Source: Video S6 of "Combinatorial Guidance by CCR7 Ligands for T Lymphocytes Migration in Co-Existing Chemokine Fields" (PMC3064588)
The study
The authors place activated human peripheral blood T cells in a fibronectin-coated microfluidic channel at 37°C and film how they move in single or superimposed fields of two chemokines, CCL19 and CCL21, which share the receptor CCR7.

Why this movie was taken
It tests one combined field, a 5 nM CCL19 gradient on a uniform background of 100 nM CCL21. There is one panel of grey time-lapse images; no fluorescent marker on the cells is described. The red bar at left stands for uniform CCL21; the green wedge at right stands for the CCL19 gradient, drawn widest at the bottom (taken to be the high-CCL19 side). The blue arrow shows flow, right to left. Cell tracks are drawn in colour: red for cells classed as moving away from the gradient, green for towards it. Recording was at 6 frames per min; the printed clock runs from 0 to 20 min. Scale bar 100 µm.

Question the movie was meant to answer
Do T cells move in any preferred direction relative to the CCL19 gradient when CCL21 is uniform, and if so, which?

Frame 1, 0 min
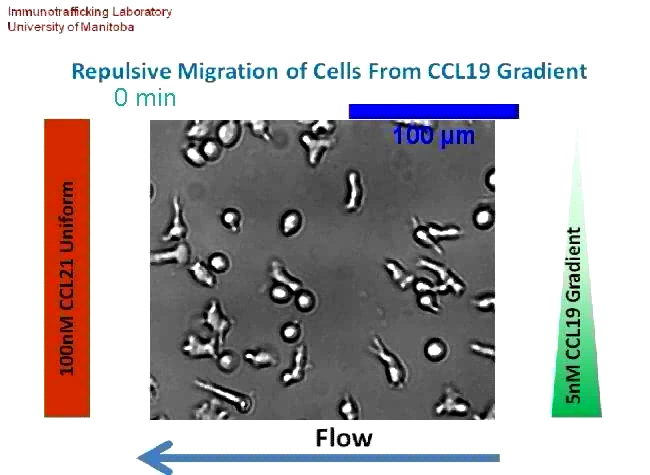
These are activated human T cells crawling on fibronectin, which their integrins can grip. In T cells generally, CCR7 signals through Gi proteins to drive actin assembly at the front, while myosin II contracts the rear, or uropod. CCL19 and CCL21 both bind CCR7, but other work shows that CCL19 desensitises and internalises the receptor more strongly. Uniform CCL21 can stimulate movement but gives no direction, so any bias along the gradient should come from the shallow CCL19 field. One possibility is that CCL19 blunts CCR7 most on the side of the cell facing its source, leaving CCL21 signalling stronger on the far side and turning an attractant into an apparent repellent. Because flow runs across the gradient, passive drift can be told apart from steering along it.

At 0 min the population is mixed. Many cells are already polarised, stretched to roughly 20–35 µm with narrow extensions, so they are probably motile or ready to move. Others are round, about 10–12 µm across, and either unpolarised or weakly attached. Several touch in small clusters, where contact could impede or deflect them. The long axes point in varied directions with no obvious common alignment, and a still frame cannot reliably tell front from uropod. The title states the authors' conclusion, but directional bias has yet to be shown by displacement.

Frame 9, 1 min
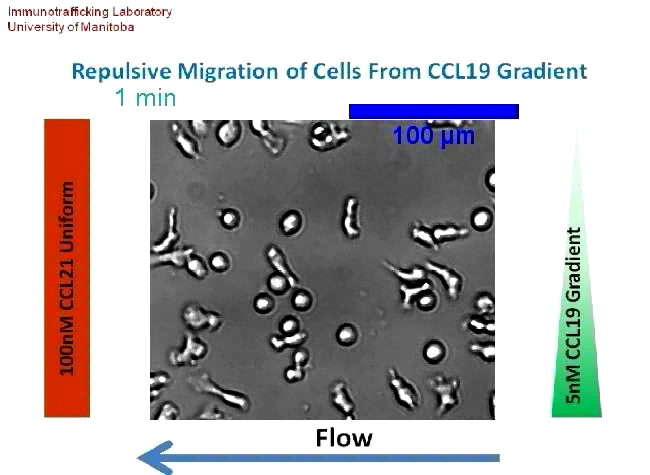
The polarised T cells are crawling already, but not yet in a shared direction. The lone elongated cell above centre moves its whole body about 15 µm toward high CCL19, and another below and right of centre goes a similar distance that way, broad front leading and thin uropod trailing. In contrast, a cell near the lower cluster crawls upstream and away from the gradient until it meets a round cell, and a cell in the central trio extends away from CCL19. Roughly 10–15 µm in about a minute is a typical speed for T cells, and implies active actin protrusion and rear contraction.

Flow does not explain these paths: several round cells stay put, and some crawlers move against it. Two round cells, however, appear abruptly near the centre, so they probably drifted in or settled from suspension rather than migrating. CCR7 stimulation by CCL21 could sustain this motility, but repulsion is not yet evident.

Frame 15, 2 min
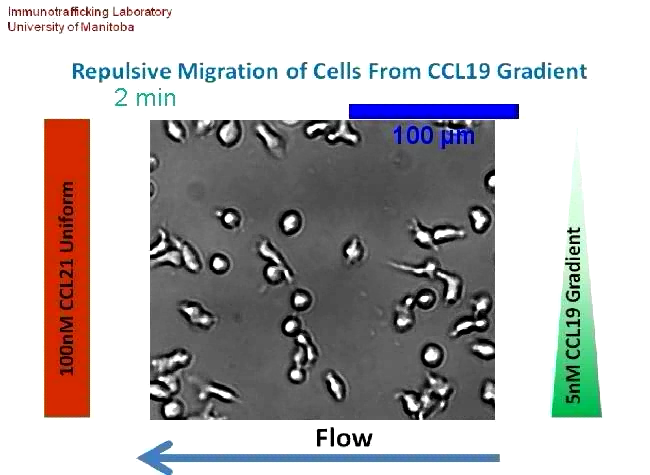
The T cells keep crawling without a common direction, and the clearest movers still include several heading toward CCL19. The lone elongated cell advances its body about 20 µm that way: it broadens at the front, then draws in its rear and becomes compact, probably because myosin contraction has caught up with protrusion. A cell leaving the right-hand cluster also crawls toward CCL19, with its thin uropod still touching a round neighbour. Against these, a lower-central cell moves steadily away by roughly 8 µm, and the elongated cell of the former central trio shifts about 6 µm away and downstream.

Near the right edge, a round cell becomes lobed late in the interval, perhaps beginning to polarise, so round shape need not mean permanent inactivity. The two round cells that appeared near the centre are gone within one frame, far too fast for crawling, supporting passive carriage by flow. Uniform CCL21 could sustain this movement, but two minutes are too short to reveal a bias.

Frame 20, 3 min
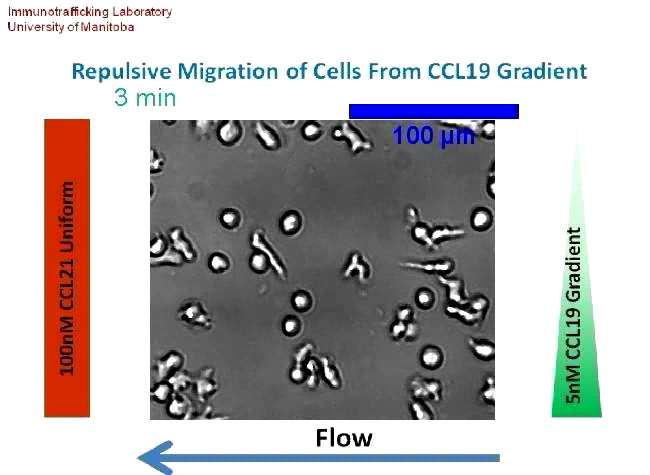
The T cells keep crawling in mixed directions, and two neighbours show this clearly: near the lower centre, one cell slides about 12 µm toward CCL19 while the adjacent elongated cell moves roughly 8 µm away, until they sit side by side. Opposite paths in nearly the same local field suggest that cell polarity, contacts or differing receptor sensitivity still outweigh any shared cue.

The lone cell advances another 8–10 µm toward CCL19 but splits its front into two arms, probably competing actin-rich protrusions, a common way for T cells to choose a new direction. The former trio's elongated cell again shifts away and downstream, and its round partner follows while other round cells stay put, suggesting towing. In the right-hand cluster, a bent elongated cell reaching toward CCL19 meets a neighbouring pair, while the cell that had crawled out of that cluster toward CCL19 continues on its own.

The lobed cell near the right edge is round again, so the earlier hint of polarisation did not hold. Bodies crossing the upper field within single frames are probably flow-borne. Repulsion is still not evident.

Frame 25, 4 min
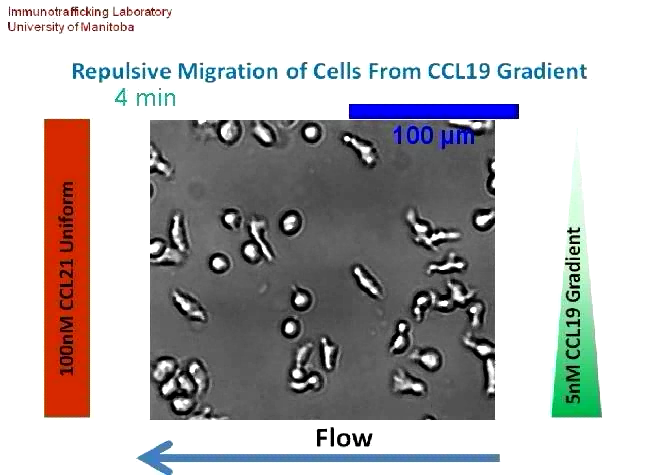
The lone T cell has settled its contest between two arms: the arm facing upstream and toward CCL19 survives, the other withdraws, and the cell re-forms as a single spindle about 10 µm further along. This supports competing actin protrusions. Its choice follows its existing heading, so persistence could explain it as well as chemokine sensing.

Some round cells are also becoming active. One beside the right-hand cluster goes from round to an elongated, bent shape in under half a minute and stays that way, probably as CCR7 or integrin signalling breaks its symmetry. A few others put out small protrusions. Nearby, a cell pulls in its long trailing uropod and advances about 8 µm straight against flow, so it is crawling, not drifting.

Headings remain mixed: the two lower-central neighbours separate, one moving toward CCL19 and the elongated one about 10 µm away. The former trio's elongated cell again moves away with its round partner, strengthening the towing idea. Population-wide repulsion is still not apparent.

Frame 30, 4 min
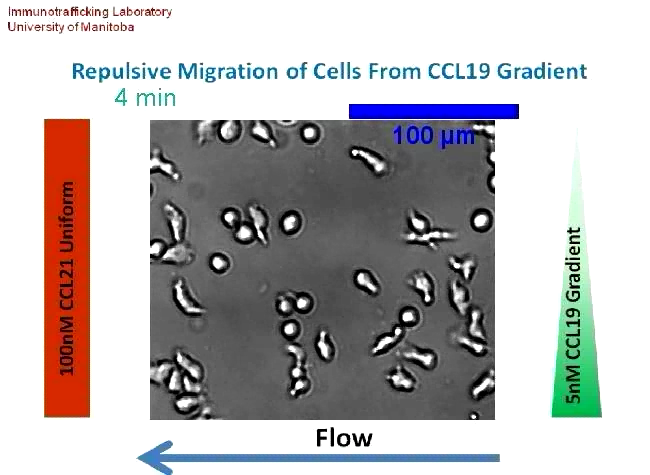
Contacts at the right-hand cluster are loosening, and more of the clear movers now head away from CCL19. One T cell breaks free by spreading a broad front on its low-CCL19 side, with a compact uropod behind, and crawls about 15 µm away and downstream. Its neighbour instead loses polarity and rounds up. A thin strand joins it to a cell stretching downstream and toward CCL19, so it may be towed.

The lone CCL19-directed cell stalls and shortens by about a quarter, which could reflect a loss of front protrusion, perhaps from receptor desensitisation or just a normal pause. The former trio's elongated cell advances about 7 µm away, broad end first, with its round partner still following, while nearby free round cells stay put. Two other spindles edge the same way.

Two crawlers still move about 8–10 µm upstream, one of them also toward CCL19, so flow is not dictating direction. This is the first hint of repulsion, but too few cells to establish it.

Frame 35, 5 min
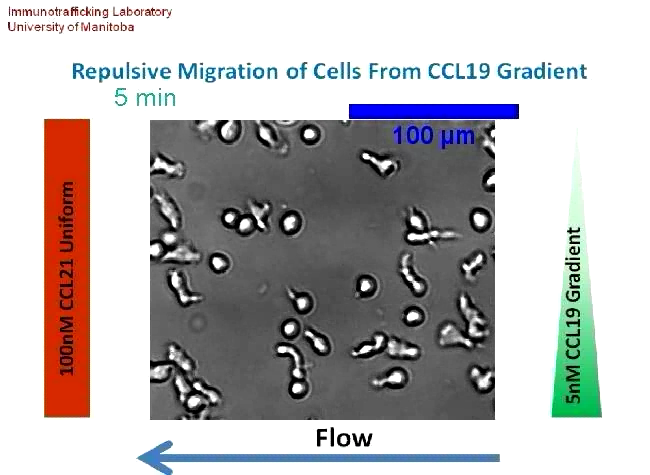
More T cells now lean away from CCL19, but the bias is still weak. To the right of centre, a cell draws out to about 25 µm and late in the interval extends a new arm away from CCL19, probably by actin-driven protrusion. The former trio's elongated cell splits its low-CCL19 front into two arms, and three other elongated cells shift roughly 5 µm the same way. At the right-hand cluster, however, a spindle slides about 10 µm toward CCL19 into its neighbour, while a cell beside it spreads a broad, flat front downstream. The uppermost spindle gains about 7 µm against flow.

The lone CCL19-directed cell rounds up where it stalled, so the pause has become loss of polarity; CCR7 desensitisation is one possible cause. Nearby, a round cell loses its strand to an elongated neighbour, deforms briefly and rounds again without following, consistent with a broken tether. A round cell that had only just touched down beside a stationary central one is gone within a frame, so it was probably passing in the flow and never gripped the fibronectin.

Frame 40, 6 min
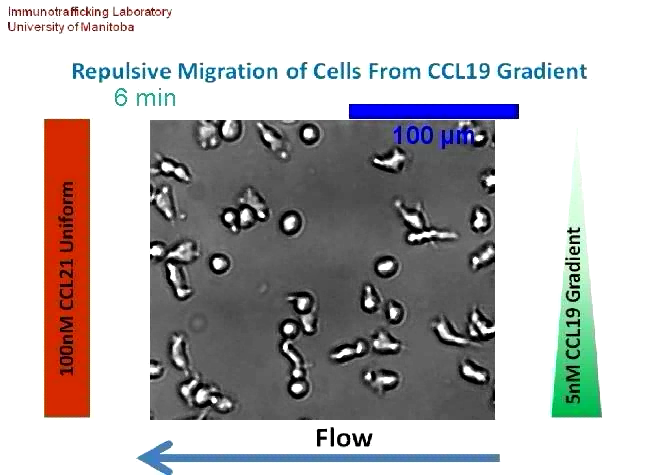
Several T cells reorganise their polarity, and the lean away from CCL19 continues, still with exceptions. The elongated lower-central cell gives the clearest evidence for it, advancing about 12 µm away until it reaches the round cells above. At the right-hand cluster, the broad cell becomes a curved spindle with a new arm away and downstream, and the former trio's elongated cell spreads another broad front toward low CCL19.

The cell that had stalled and rounded repolarises within about 10 s and moves roughly 7 µm toward CCL19, so any loss of CCR7 sensitivity there was brief, or the pause was spontaneous.

Right of centre, the cell with the new low-CCL19 arm retracts it, rounds up and shifts about 15 µm, mostly downstream. A nearby round cell deforms and moves about 10 µm downstream in some 20 s, fast for crawling. Weakened adhesion may be letting flow push these two, so their movement says little about repulsion. The uppermost spindle still gains about 6 µm upstream.

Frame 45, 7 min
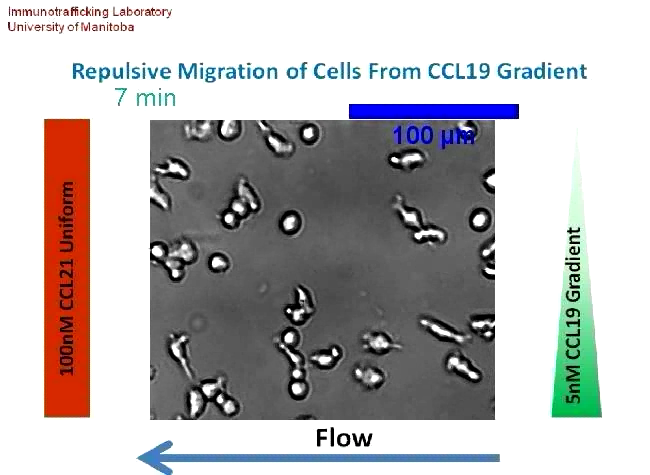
Flow is now stripping weakly held T cells from the fibronectin. Right of centre, three round or short cells disappear within about 20 s. Two first slip roughly 13 and 26 µm downstream, if the second is the same cell, too fast for crawling. The third is the lone cell that had crawled toward CCL19 from the start: it shortens to a compact teardrop and is gone within a frame, so this clear CCL19-directed mover is lost without turning round. Probably too few integrin bonds resist the shear, so these losses are neither repulsion nor a change of heading.

Among cells that stay attached, the lean away from CCL19 is modest. At the right-hand cluster, the curved spindle straightens to about 30 µm, extending its low-CCL19 end about 8 µm, mostly downstream, and the cell below it shifts a similar distance away and downstream. The former trio's elongated cell stretches farther away with its round partner in tow. A left-edge cell draws in its high-CCL19 end by about 9 µm, probably by myosin contraction, but its other end scarcely advances.

Counterexamples remain: the spindle that has been gaining upstream since 4 min, now at upper right, crawls about 10 µm straight against flow, while a lower-central spindle slides about 14 µm downstream and slightly toward CCL19.

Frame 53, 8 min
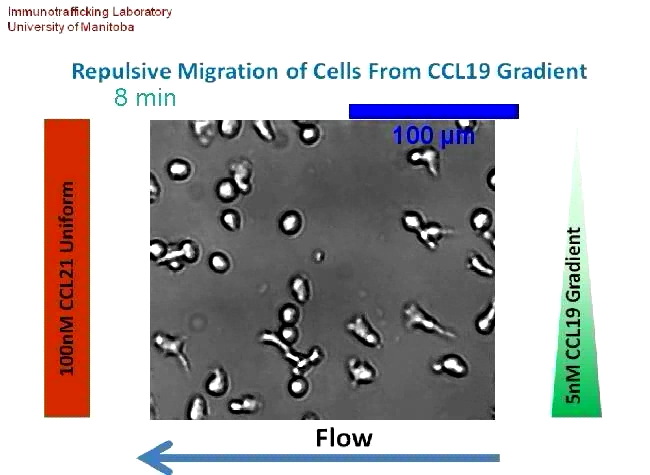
Repulsion now has its strongest support so far: several attached T cells crawl away from CCL19 together. At right, the long spindle moves about 10 µm away and downstream, with a broad low-CCL19 front and a thin trailing uropod, a shape that points to active crawling. A cell to its left extends a front and covers a similar distance. A spindle at the low-CCL19 edge, which over the previous minutes had edged upstream and toward CCL19, reverses and withdraws roughly 10 µm away and downstream. Because many of these paths also run with the flow, shear may help set their angle, but it would not drive the cross-flow part.

The former trio's elongated cell advances about 10 µm away. One round partner follows, while a second round cell is left behind, as expected if towing depends on an intact contact.

Exceptions remain. The upper-right spindle crawls about 10 µm further upstream, then puts an arm toward CCL19, and one cell leaves the lower-left cluster against flow. An upper-left cell rounds up, so polarity is still turning over.

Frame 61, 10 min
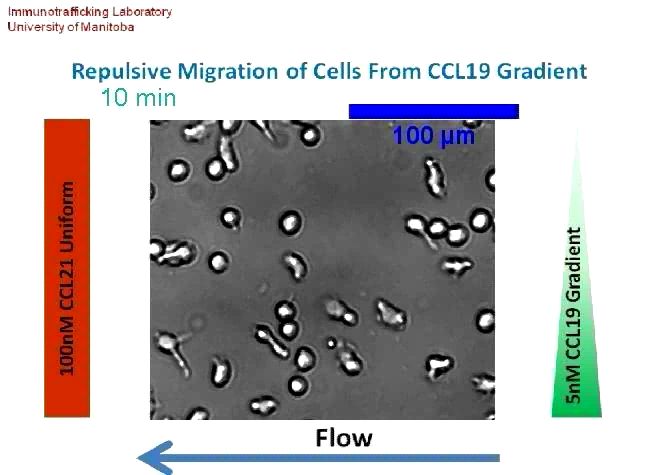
The attached T cells now show the lean away from CCL19 more clearly, led by four cells around the centre. One moves about 14 µm away with little downstream shift; its lower-right neighbour travels about 17 µm diagonally away and downstream, broad front ahead of a compact uropod. Flow cannot explain the cross-flow part. The long spindle draws in its trailing uropod, probably by myosin contraction, yet travels mainly downstream, making it weaker evidence. The former trio's elongated cell carries its round partner along a matching path of roughly 14 µm, strengthening the towing idea.

The upper-right cell is a clear exception: it commits to its earlier arm and turns about 13 µm toward CCL19. Near the bottom, another crawls about 10 µm upstream. Differences in polarity or CCR7 sensitivity could underlie this variation.

In the lower-central cluster, a branched cell rounds within about 20 s and separates from its spindle neighbour. A round cell appearing abruptly at the right-hand cluster was probably delivered by flow.

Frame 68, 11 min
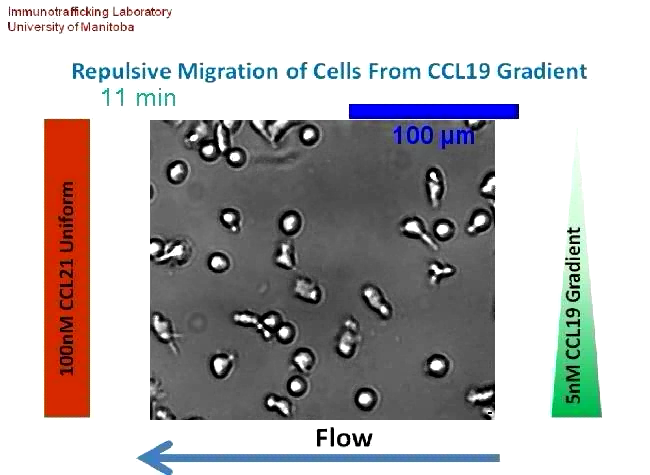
The central T cells keep crawling away from CCL19, giving the steadiest support for repulsion so far. One moves about 12 µm almost straight across the flow, sending a narrow arm toward low CCL19, so shear cannot account for its path. Another spreads a broad, flat front ahead of its compact uropod and covers roughly 24 µm diagonally, fast for a T cell; flow may have helped its downstream part. Two neighbours each gain about 7–8 µm away. The former trio's elongated cell, with its round partner still alongside, gains about another 10 µm and reaches the low-CCL19 edge of the field. At the left edge, a cell draws up its long trailing uropod as its body advances, probably by myosin contraction.

Exceptions continue: a bottom cell crawls about 8 µm upstream, the upper-right cell edges toward CCL19, and the lower-right branched cell rounds up.

Adhesion is also being gained and lost. A round cell leaves the right-hand cluster within a frame, while another arrives near the bottom and holds its place, probably gripping fibronectin. A round cell nearer the right edge draws out into a pear shape without leaving its place, perhaps beginning to polarise.

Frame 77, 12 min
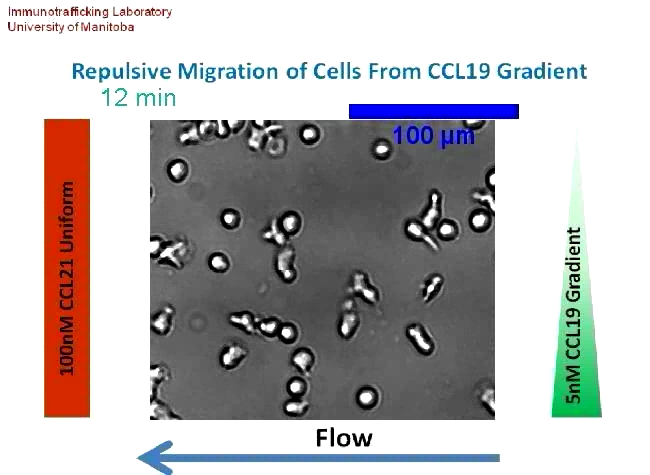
The central T cells keep crawling away from CCL19, and a newly polarised cell now joins them. Toward the lower right, a round cell stretches into a spindle within about 20–40 s, probably as CCR7 and integrin signals break its symmetry, and travels about 19 µm away and downstream. A central cell covers roughly 20 µm diagonally, while another moves about 10 µm almost straight across flow, so shear alone cannot explain the bias.

Contact also shapes paths. The leading central cell meets a stationary round cell, branches, and squeezes past its downstream side. In the lower-central cluster, the spindle that had parted from its branched neighbour pulls out a thin connection to a round pair, then shortens without moving them, so their adhesion outweighs its pull. The former trio's elongated cell moves almost out of view at the low-CCL19 edge.

Exceptions persist: the upper-right cell moves about 14 µm toward CCL19, narrow rear trailing; the branched cell below it becomes a spindle and goes about 10 µm the same way; a bottom cell crawls about 11 µm upstream. Near the right edge, the pear-shaped cell rounds up again, so polarity remains reversible.

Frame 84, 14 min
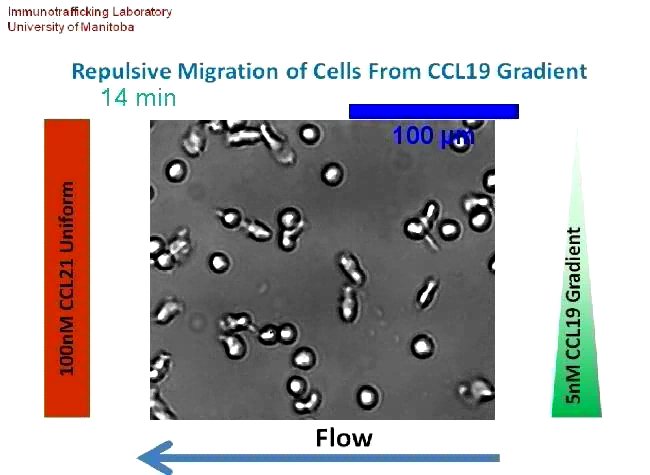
The central T cells keep advancing away from CCL19, but contacts now shape where they go. The lower cell of a central pair moves about 10 µm almost straight across the flow, and its neighbour straightens from a branched shape into a spindle and covers about 12 µm away and downstream. Another travels about 15 µm away until it meets a stationary round cell, where it shortens and pushes a thin arm around the upstream side. The cell that had squeezed past the same obstacle leaves mainly downstream and contacts the next round cell, so its path is weaker evidence for repulsion.

The lower-central spindle draws out a longer strand while the round pair it is tied to stays put, probably because adhesion outweighs its pull.

Exceptions persist. A cell at the low-CCL19 edge stretches to about 30 µm, its broad, flat front advancing about 10 µm toward CCL19 and upstream. A lower-right spindle rounds up, so polarity remains unstable. Round cells seen for only a frame were probably carried by flow.

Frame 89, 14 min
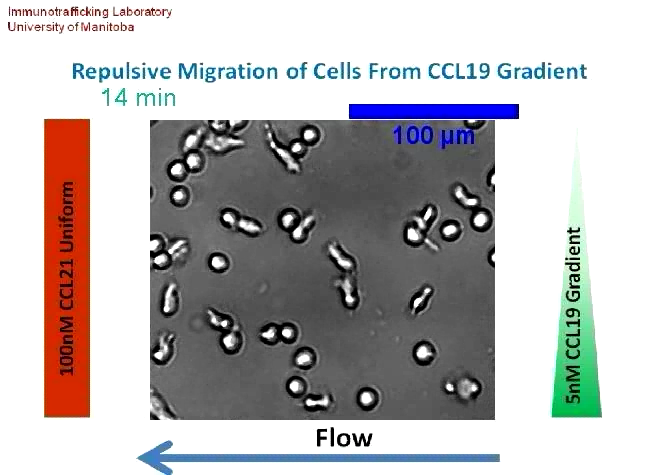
The repulsive response holds, and some cells now move away from CCL19 without help from flow. The T cell that was reaching around a round neighbour brings its body after that arm, about 6 µm upstream and slightly away; the lower cell of the central pair goes about 8 µm straight across flow and pushes a ragged front against its partner. At the left edge, one cell crawls roughly 10 µm away and slightly upstream. The upper central cell moves a similar distance away and downstream, and a right-hand cell leaves its round neighbour that way as a curved spindle.

At lower left, a strand to a round pair gives way; the freed cell moves about 9 µm, mostly downstream, while the pair stays put, so adhesion probably beat its pull.

The low-CCL19-edge cell still extends toward CCL19, though its broad front narrows, and a bottom cell edges upstream. Round cells crossing the upper field, one apparently moving nearly 50 µm within a frame, are flow-borne and not migrating.

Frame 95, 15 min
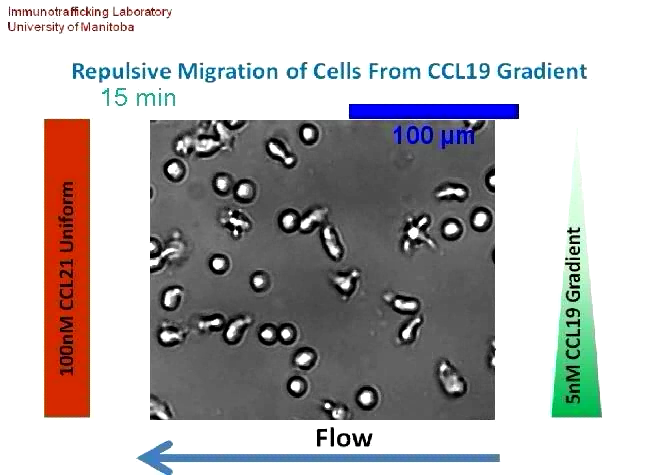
The lean away from CCL19 persists, again with cells moving away while gaining ground against the flow, but more cells now lose or change their direction. The upper central cell moves about 8 µm away and 5 µm downstream, parting from its partner, which shortens, branches and shifts about 6 µm away. At lower left, one cell crawls roughly 8 µm away and slightly upstream; another sends an arm the same way.

Clear exceptions remain: a lower-right spindle travels about 17 µm toward CCL19, and the bottom cell crawls about 10 µm upstream and toward it. The low-CCL19-edge cell halts its run toward CCL19. It draws in its thin rear, shortens from about 32 to 19 µm, and its former front narrows to a knob, so polarity may be reversing.

Contacts hold other cells up. The cell that had squeezed past the central obstacle and the next round cell it reached merge into one ruffled outline, possibly one climbing over the other. At right, the upper-right cell that had headed toward CCL19 is caught against the cell it met at about 12 min; the two overlap and put out spikes on several sides, so the star-shaped outline comes from at least two cells in contact. Round cells appearing or vanishing within a frame are probably flow-borne.

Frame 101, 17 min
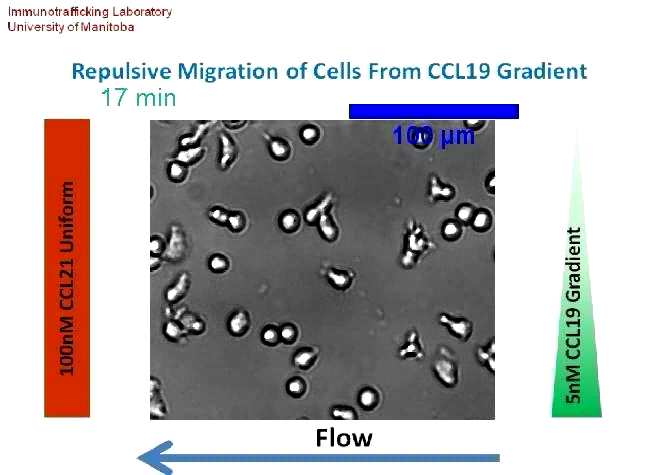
The attached T cells still include some moving away from CCL19, but turning, stalling and collisions blunt the bias. The central spindle crawls about 10 µm away, nearly straight across flow, and then jams against its partner, which stays beside a stationary round cell. A left-edge cell moves roughly 6 µm away and slightly upstream, so shear is not carrying it.

Against these, an upper-left spindle enters the field about 14 µm toward CCL19, and a lower-right spindle covers about 10 µm that way, then shortens into three arms, probably competing actin protrusions. At right, the star-shaped knot of touching cells lengthens toward CCL19, as one of them probably pushes out a front on that side, but stays ragged.

The low-CCL19-edge cell now has its body at the high-CCL19 end and a thin tail pointing away, so it keeps its old polarity although it has stopped. The ruffled outline near the centre-left resolves into a two-lobed pair still in contact, with little displacement.

Several round cells and one elongated cell are seen for a single frame among the attached ones, so they were probably carried past in the flow.

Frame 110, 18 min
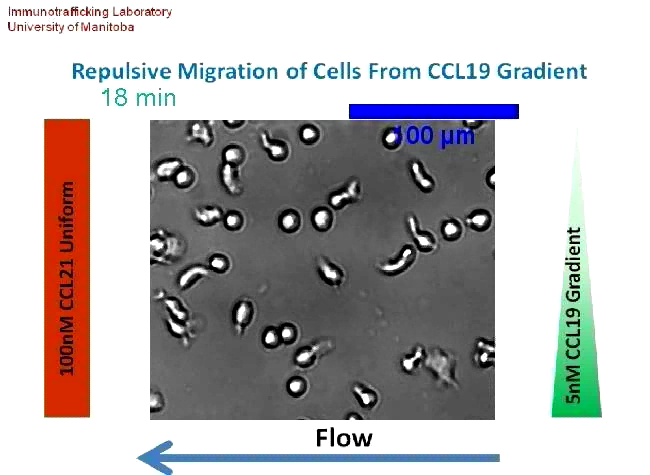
Two T cells now move away from CCL19 while also working against flow, so passive drag cannot be carrying them. One of the jammed central cells swings upstream, frees itself and travels roughly 16 µm diagonally, broad end leading, while its partner loses polarity and rounds up. At left, another stretches about 12 µm away and upstream until it touches a round cell. An upper-right cell smooths from lobed to a spindle and moves about 14 µm away and downstream. A lower-central cell spreads a thin, flat front upstream and away, probably actin-driven.

The knot of touching cells at right comes apart: one, probably the cell that had arrived from the low-CCL19 side, leaves as a curved spindle heading downstream, while the other stays, compact with a thin tail.

Exceptions remain: the upper-left spindle advances about 14 µm toward CCL19. A round cell then lands against it, flow-borne. A spindle near the lower right is seen for only a frame or two, displaced far downstream, so it was probably passing in the flow. The population lean is weak here, with nearly as many cells gaining ground toward CCL19 as away.

